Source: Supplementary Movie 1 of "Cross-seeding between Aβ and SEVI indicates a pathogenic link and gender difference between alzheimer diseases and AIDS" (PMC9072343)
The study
The authors test whether SEVI, a peptide fragment of prostatic acid phosphatase found in human semen, interacts with amyloid-β (Aβ), using in vitro aggregation assays, cultured neuroblastoma cells and C. elegans.

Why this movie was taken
It belongs to the motility assay on transgenic C. elegans strain GMC101, which is designed to express human Aβ1-42 in body wall muscle after a shift from 20 °C to 25 °C. Age-synchronized worms were raised at 20 °C to the L4 stage, then placed on plates with or without SEVI. For filming, one representative worm per group was moved to liquid M9 buffer; the text says these worms were from day 9. After a title card there are four labelled panels: top left, untreated, 20 °C; top right, untreated, 25 °C; bottom left, 5 µM SEVI, 25 °C; bottom right, 20 µM SEVI, 25 °C. No fluorescent marker is described for this recording; label colours only identify groups. Frame interval, playback speed and scale are not given.

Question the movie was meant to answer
How do posture and movement in liquid compare among worms kept at the two temperatures, and with or without SEVI at 25 °C?

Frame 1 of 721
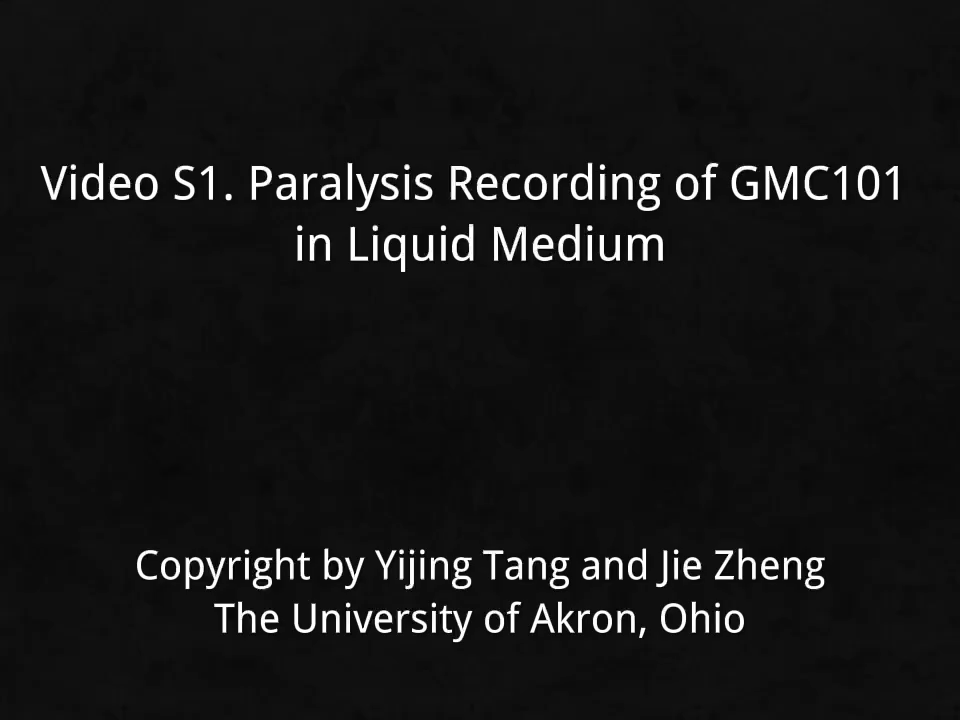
The system is the neuromuscular machinery that bends a nematode. In C. elegans generally, 95 body wall muscle cells lie in four strips beneath the cuticle. Cholinergic motor neurons excite muscle on one side while GABAergic neurons relax the opposite side, and the pressurised body and elastic cuticle turn this alternation into dorsoventral bends. In liquid, a healthy young adult thrashes rapidly, roughly one to two cycles per second, so swimming is a sensitive test of repeated contraction and relaxation.

GMC101 worms make human Aβ1-42 in these same muscle cells. In earlier work with this strain, a shift to 25 °C led to Aβ aggregation and paralysis, probably because protein folding capacity in the muscle is overwhelmed. The experiment asks whether warmth reduces movement here and whether SEVI, given from outside, changes that outcome, for better or worse. Warmth also speeds ageing, and day 9 worms are already past their prime, so slow movement alone would not prove Aβ toxicity; nor can one worm per group show how typical it is.

No worm is visible yet: the frame is a title card announcing a paralysis recording in liquid, so posture and motility in all four groups remain unknown.

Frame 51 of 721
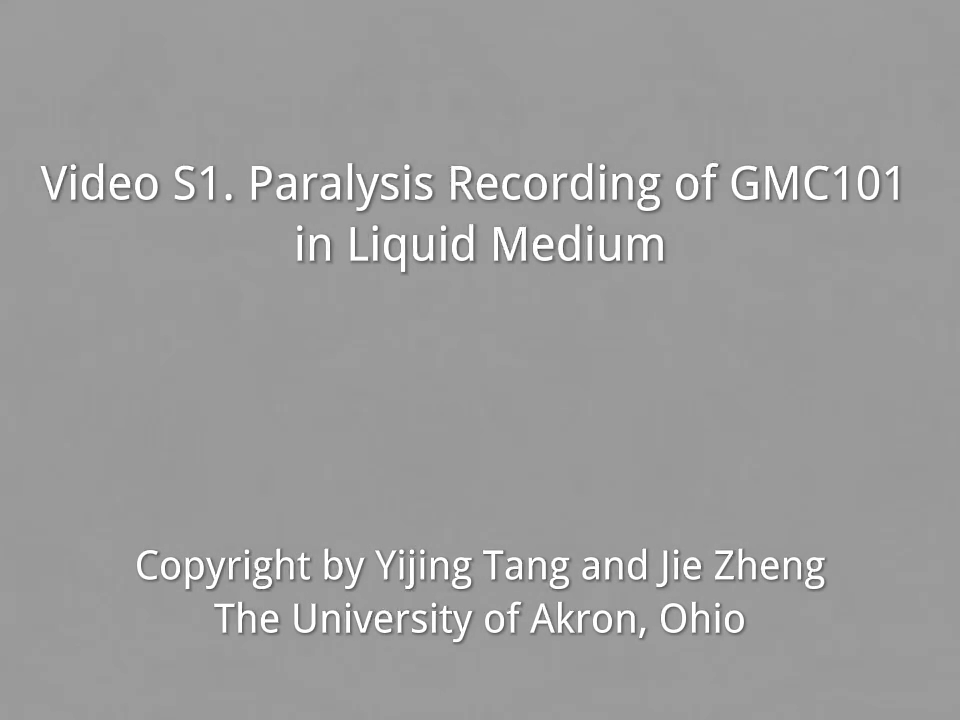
No worm has come into view, so the neuromuscular system has given no evidence yet: the title card is only brightening in an edited fade, not responding to anything in the M9 buffer. Posture and thrashing in all four groups remain unknown, and this interval neither supports nor weakens the idea that Aβ1-42 in the body wall muscle limits movement at 25 °C.

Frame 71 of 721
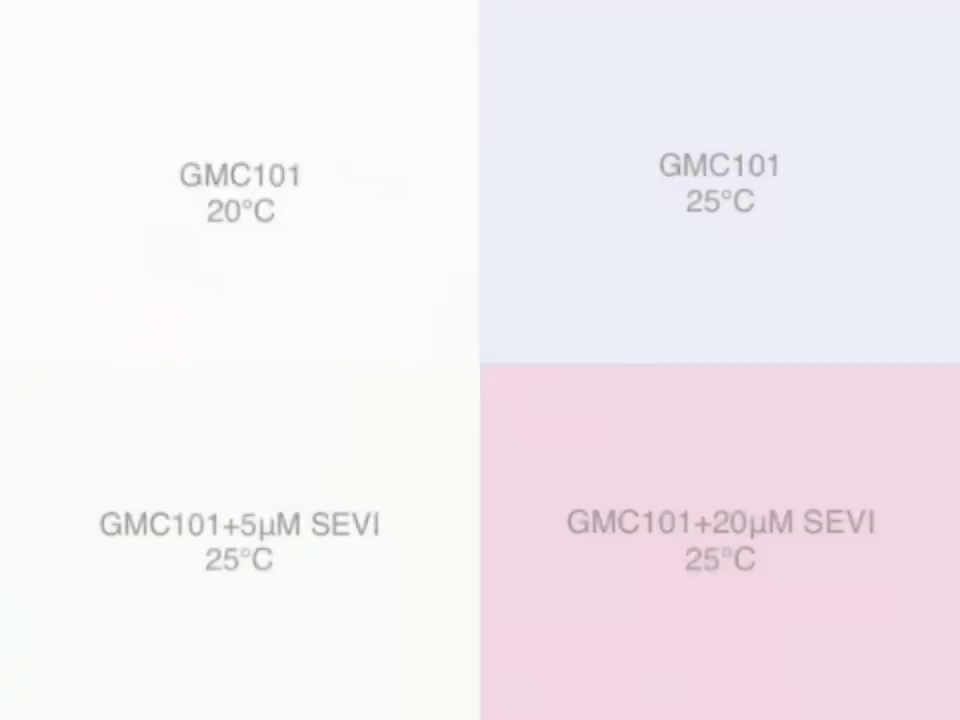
The worms' neuromuscular system is still unseen, because the four panels carry only group labels, but the labels set out what each comparison can reveal. All four groups are GMC101, so each is designed to make Aβ1-42 in body wall muscle. Untreated worms at 20 °C against 25 °C test the effect of warmth, which mixes Aβ stress with faster ageing. The three 25 °C groups hold temperature constant, so a graded difference across 0, 5 and 20 µM SEVI would point to the peptide.

Any such effect needs a route. SEVI is given on the plate, whereas the Aβ is made inside muscle cells, so SEVI would have to be swallowed and cross the gut, or act indirectly, for example through stress responses or feeding; this recording cannot tell these apart. Without an Aβ-free strain among the panels, it also cannot separate SEVI acting on Aβ from SEVI acting on the worm generally.

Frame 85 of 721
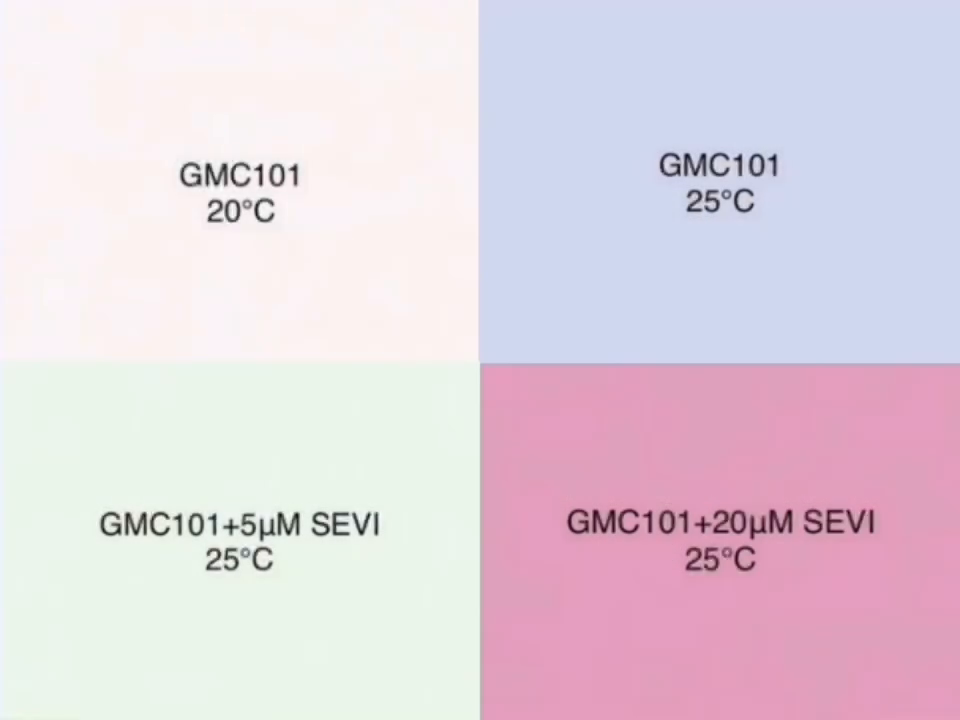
The worms have still not appeared, so their body wall muscles have shown neither contraction nor paralysis; the four group labels simply became fully legible, and the deepening panel tints are editing, not a stain or a response to SEVI. This interval therefore says nothing about whether warmth or SEVI alters movement, and all four groups remain equally open.

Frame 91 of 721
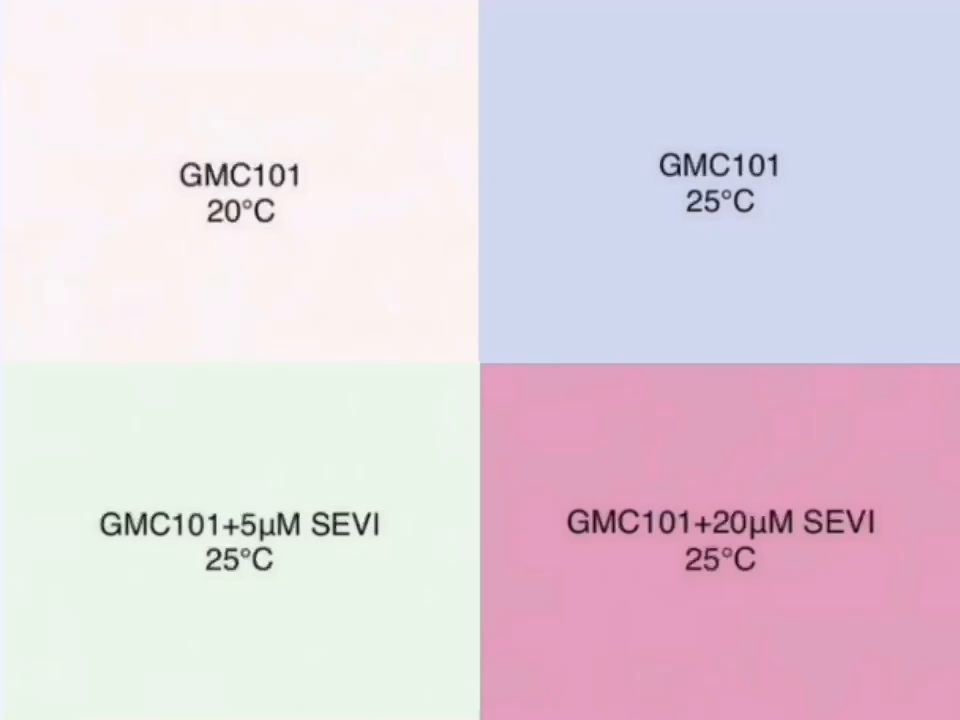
The worms remain out of view, with only the four group labels on screen, so their body wall muscles have given no evidence of bending, weakness or paralysis over this interval. The lack of motion here belongs to a static label card and must not be read as paralysis in any group; whether warmth or SEVI changes swimming is still untested by this recording.

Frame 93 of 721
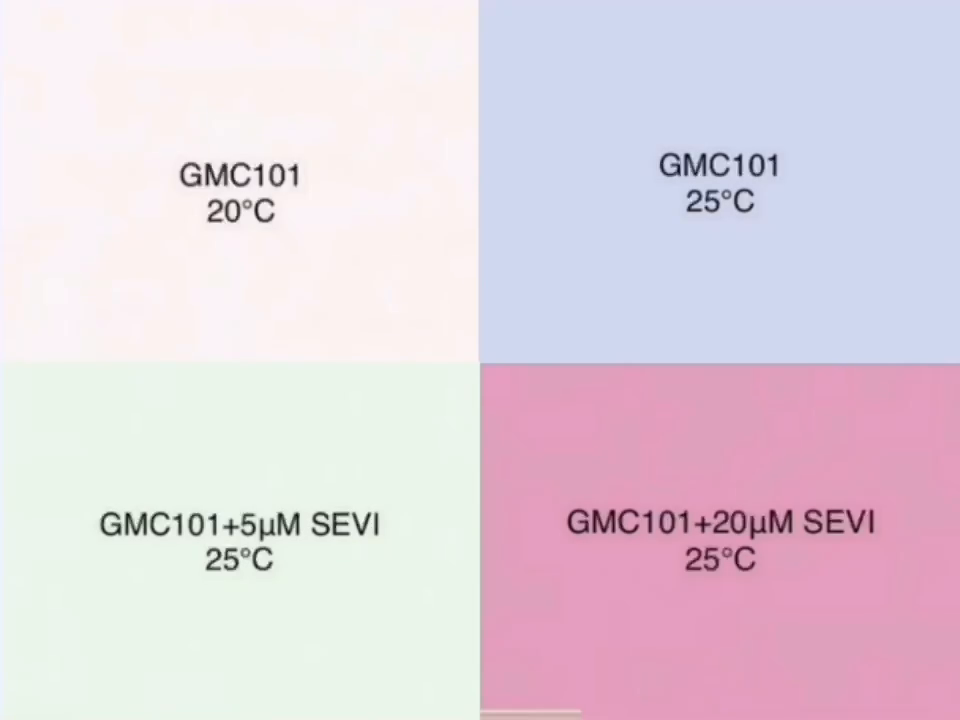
The worms are still out of view in all four groups, so their muscles have given no sign of bending, weakness or paralysis. The only change is a thin, straight-edged strip at the lower edge of the 20 µM SEVI panel, while the labels around it stay as they were. Nothing in it can be identified as a worm, so it is best treated as an editing or encoding mark, neither movement by an animal nor a sign that one group is coming into view first.

Posture and thrashing can be judged only once whole bodies are in view, so the effects of warmth and SEVI remain untested here.

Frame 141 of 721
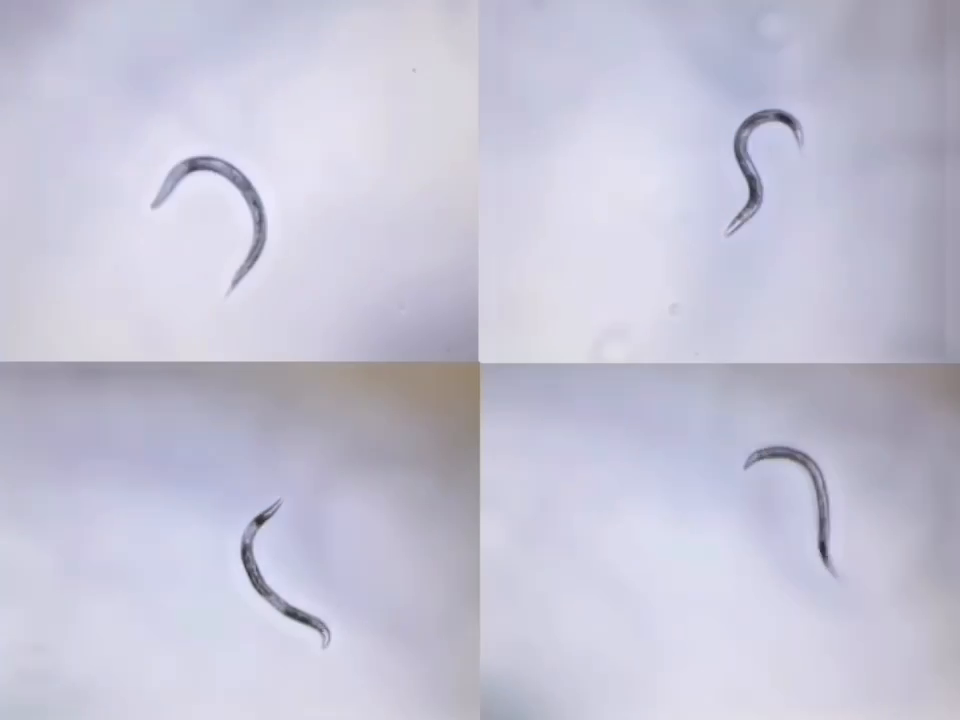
The body wall muscles of the 20 °C worm are alternating across the whole body: its deep C-bend opens out and reverses into a C facing the opposite way, as excitation passes from one muscle side to the other. The doubled body midway is frame blending, not a second animal. In contrast, the untreated 25 °C worm holds the same hooked S throughout, so no bending cycle is running. That fits Aβ-impaired muscle, but a pause, motor neuron failure or faster ageing could look the same in so short a stretch.

With SEVI at the same temperature, muscle output differs. The 5 µM worm shifts modestly, mainly as one end of its curve unbends, while the 20 µM worm straightens and then arches the other way, close to a full reversal. This first graded comparison favours SEVI preserving movement over worsening it, probably by limiting Aβ toxicity or by acting more generally. With one worm per group, and assuming equal playback speed, it remains only suggestive.

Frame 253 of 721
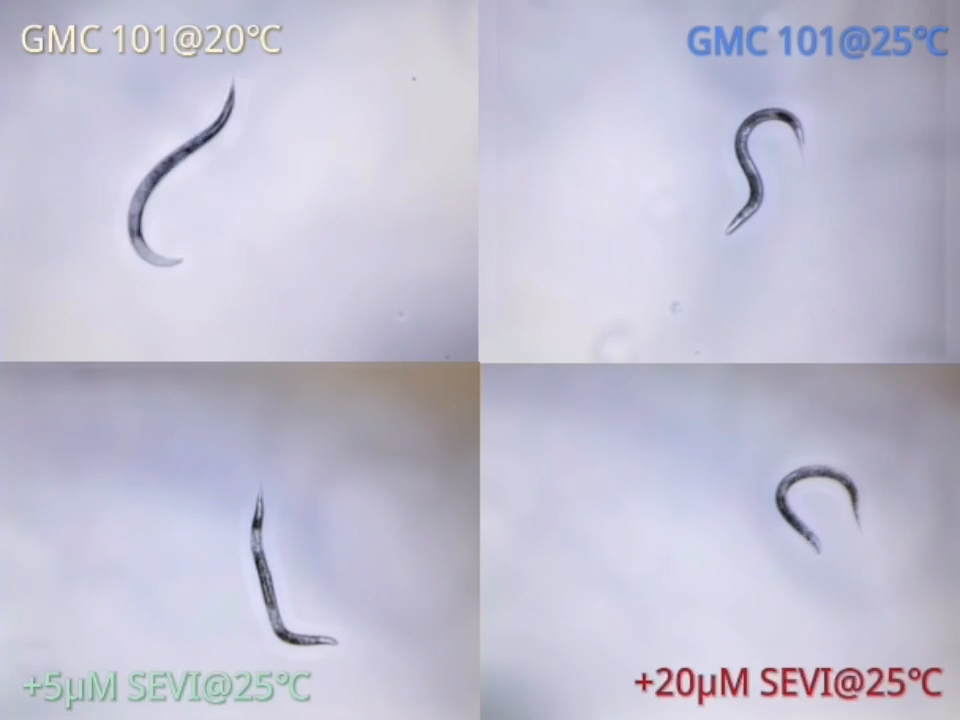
The 20 °C worm's motor circuit is sending bends from head to tail, the pattern of forward swimming. Its paler, blunter end, probably the head, curls to the opposite side first; the new bend then spreads into the midbody while the tapered tail still holds the old one. It repeats this cycle about every 30 frames, so muscle along most of the body contracts and relaxes in sequence.

The untreated 25 °C worm keeps the same S and position, head included, which makes a brief pause less likely and paralysis more likely. Aβ-damaged muscle could explain this, but without a touch test death cannot be excluded.

The 5 µM worm swings slowly but deeply: its clear, blunter end, probably the head, hooks over first, and the bend runs back until the body forms a deep C opposite to its starting one. It then straightens, bends sharply behind the head toward the first side, and almost stops. Muscle on both sides still works, so intermittent motor drive is the likelier fault. The 20 µM worm closes into a near ring, opens through a shallow opposite bend and closes again, blunter end leading, in about 80 frames. If playback speeds match, SEVI is associated with partial rather than complete preservation of movement.

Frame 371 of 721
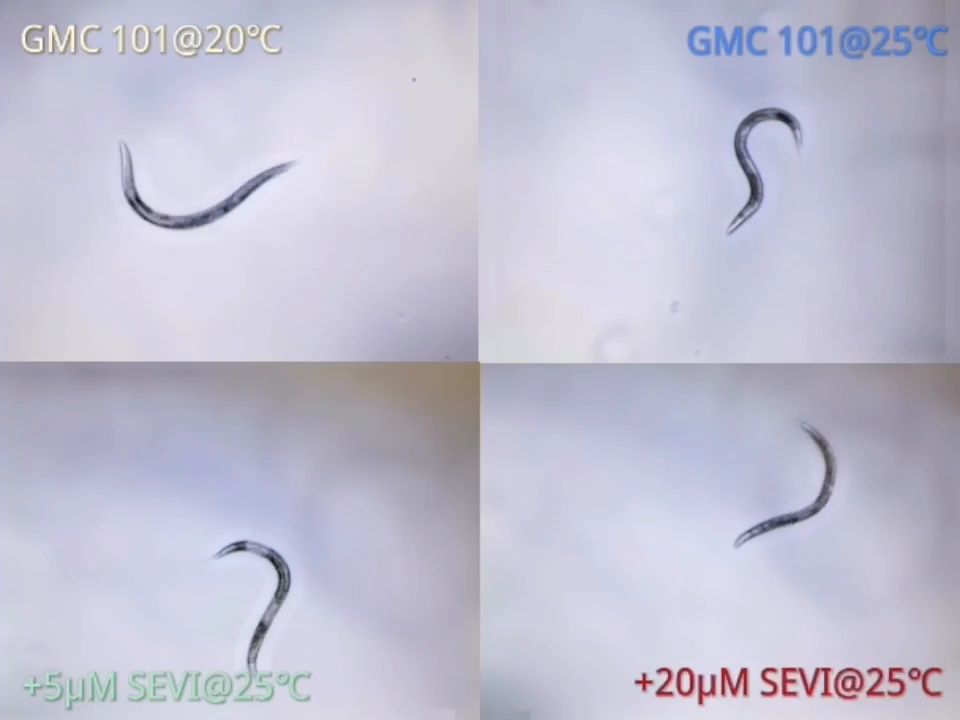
The 20 °C worm is still swimming in repeated head-first strokes, so its motor circuit and muscle have not tired visibly. One side contracts hard enough to bring head and tail together in a near ring, then the head swings out first, the bend moves through the midbody, and the tail releases last, leaving an open C of opposite sense. Bends are deeper on one side than the other, and the worm has swung round through more than half a turn, so unequal strokes probably steer it.

The 20 µM worm has meanwhile reversed its bend three times: a shallow bend, a deep C on the other side, then the shallow bend again. In the last of these its blunter end swings first and its tapered end curls in later, so bends still pass along the body, only more slowly. The 5 µM worm holds its sharp bend behind the head until about frame 293, then straightens and reverses into a deep C. This bend then shifts toward the tail while the head end unbends, so it starts late but is not simply weak.

The untreated 25 °C worm keeps its hooked S through many of its neighbour's cycles, making a brief rest improbable. The difference among the 25 °C worms still fits SEVI partly protecting movement, but whether it acts on Aβ1-42 is not shown.

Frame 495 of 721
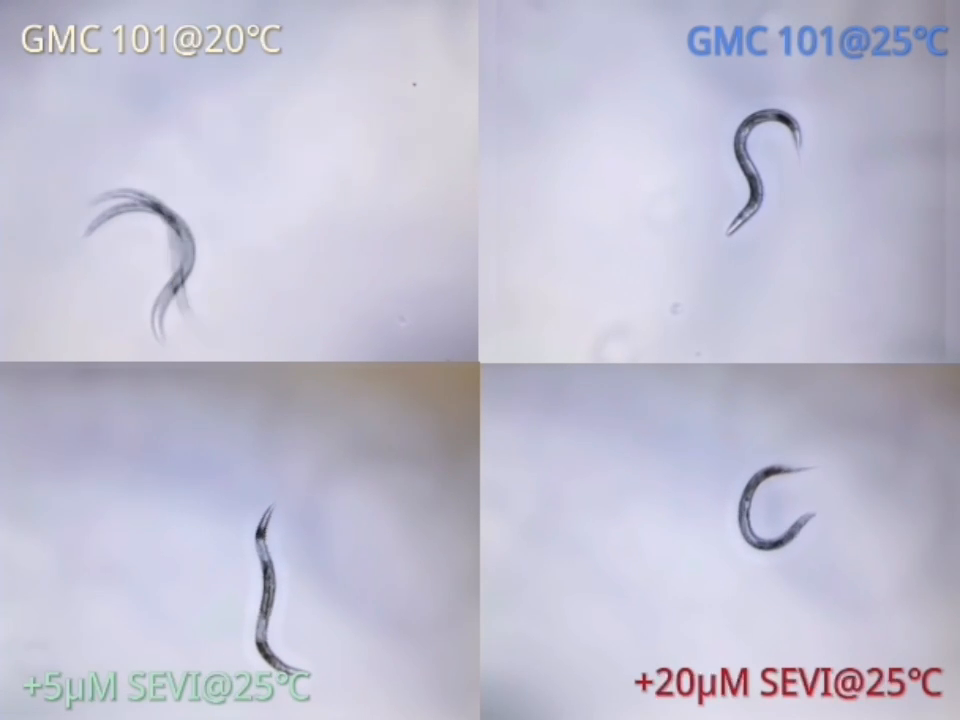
The 20 °C worm's motor circuit is still driving full head-first strokes: the pale head curls in until the body forms a deep C, then swings back to the opposite side while the tail keeps the old bend. The worm has also turned around since the earlier strokes, so its muscle can steer it as well as power each stroke.

The 20 µM worm's bend has reversed side three times, and it ends by drawing both ends in to close a single deep C. Its two sides are unequal: the body turns through about 225–255° in the deep bends but only about 100° in the opposite ones. Its muscle can therefore shorten strongly on one side, while the other bends less; slow alternation is probably the larger deficit. The 5 µM worm undoes its midbody hook, pauses, forms a second deep hook on the same side near frame 451, and undoes that too before easing into a faint S. Its quiet spells are therefore pauses between strong bends rather than weak output.

The untreated 25 °C worm remains fixed. Because cuticle elasticity tends to open bends, its hooked S may reflect unrelaxed or stiffened muscle, though this is a guess. The graded difference still fits partial protection by SEVI.

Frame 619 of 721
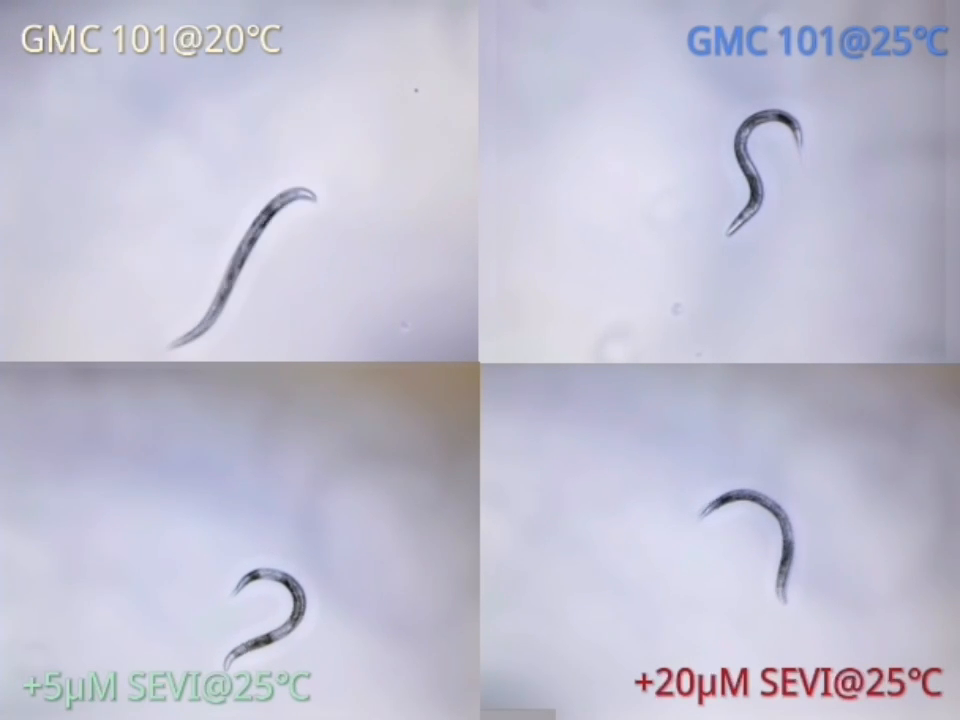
The 20 °C worm's motor circuit is still producing head-first strokes with no visible fatigue. Its body closes into a deep C, then the pale head swings to the opposite side and the midbody straightens, while the tail releases last.

The 20 µM worm has completed another full cycle and reversed its bend again. As its neighbour makes that stroke, it goes from almost straight to an open arch: its blunter end bends first and its tapered end curls in later. This suggests its motor circuit can still send a bend along the body, only more slowly.

The 5 µM worm first bends its midbody weakly while its head stays turned the other way, so the bend dies out. It then closes into a deep C near frame 539, lingers, and unbends head first. From about frame 587 the head hooks to the other side and the bend runs back through the midbody to the tail, leaving a deep hook. Muscle on both sides can therefore shorten hard and bends can travel the whole body; slow, irregular alternation is probably the main deficit.

The untreated 25 °C worm keeps its S, consistent with lasting paralysis or death. Movement still ranks with SEVI dose, but one worm per group cannot establish dose dependence or an action on Aβ.

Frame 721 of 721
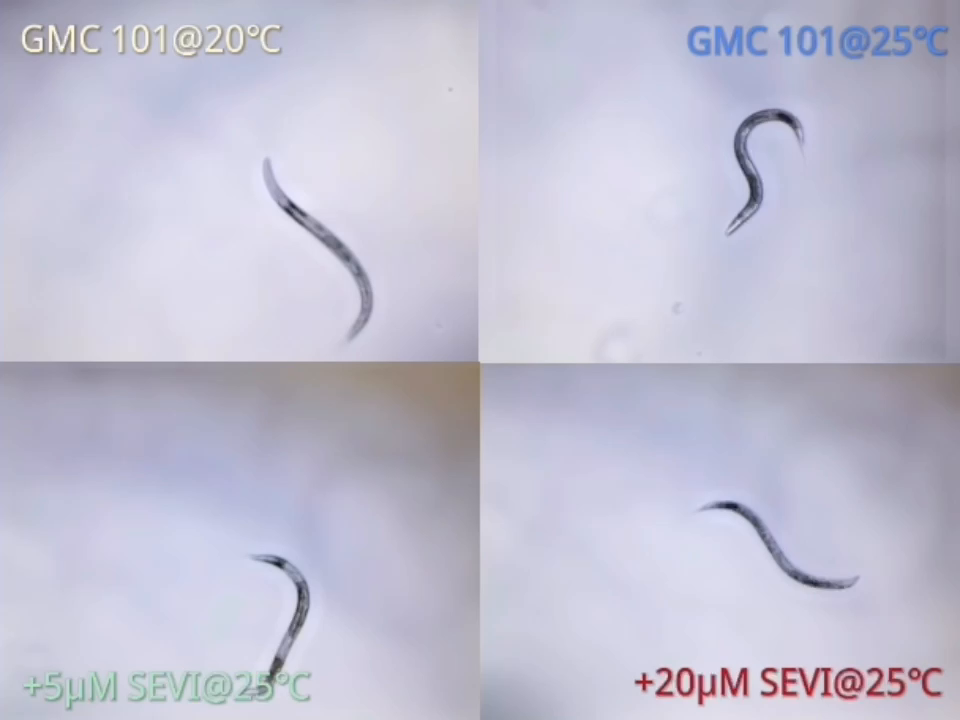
The 20 °C worm's motor circuit is still completing head-first strokes at the end of the recording. The body closes into a deep C, then the pale head swings out, the midbody straightens, and the tail alone keeps the old bend.

The 20 µM worm makes one more full cycle and ends in a similar transition. It lingers briefly in its arch, then its blunter end, probably the head, swings out first, turning the arch into an S while the tapered end keeps its curve. Short delays at the turning points thus add to its longer cycle, but it never rests for long.

The 5 µM worm passes its hook off at the tail and bends the other way. A weaker midbody bend then runs tailward while the head stays turned to the opposite side, so head and body are briefly out of step. It next forms a shallow C, and finally the head end curls and a bend grows on the same side as the old hook. Its motor output stays slower and less regular. The untreated 25 °C worm never leaves its S, so paralysis or death remains most likely.

Across these single worms, SEVI accompanies greater retained movement at 25 °C, suggesting partial protection. Whether less toxic Aβ1-42, slower ageing or another response underlies it needs replicate worms, Aβ measurements and an Aβ-free control.

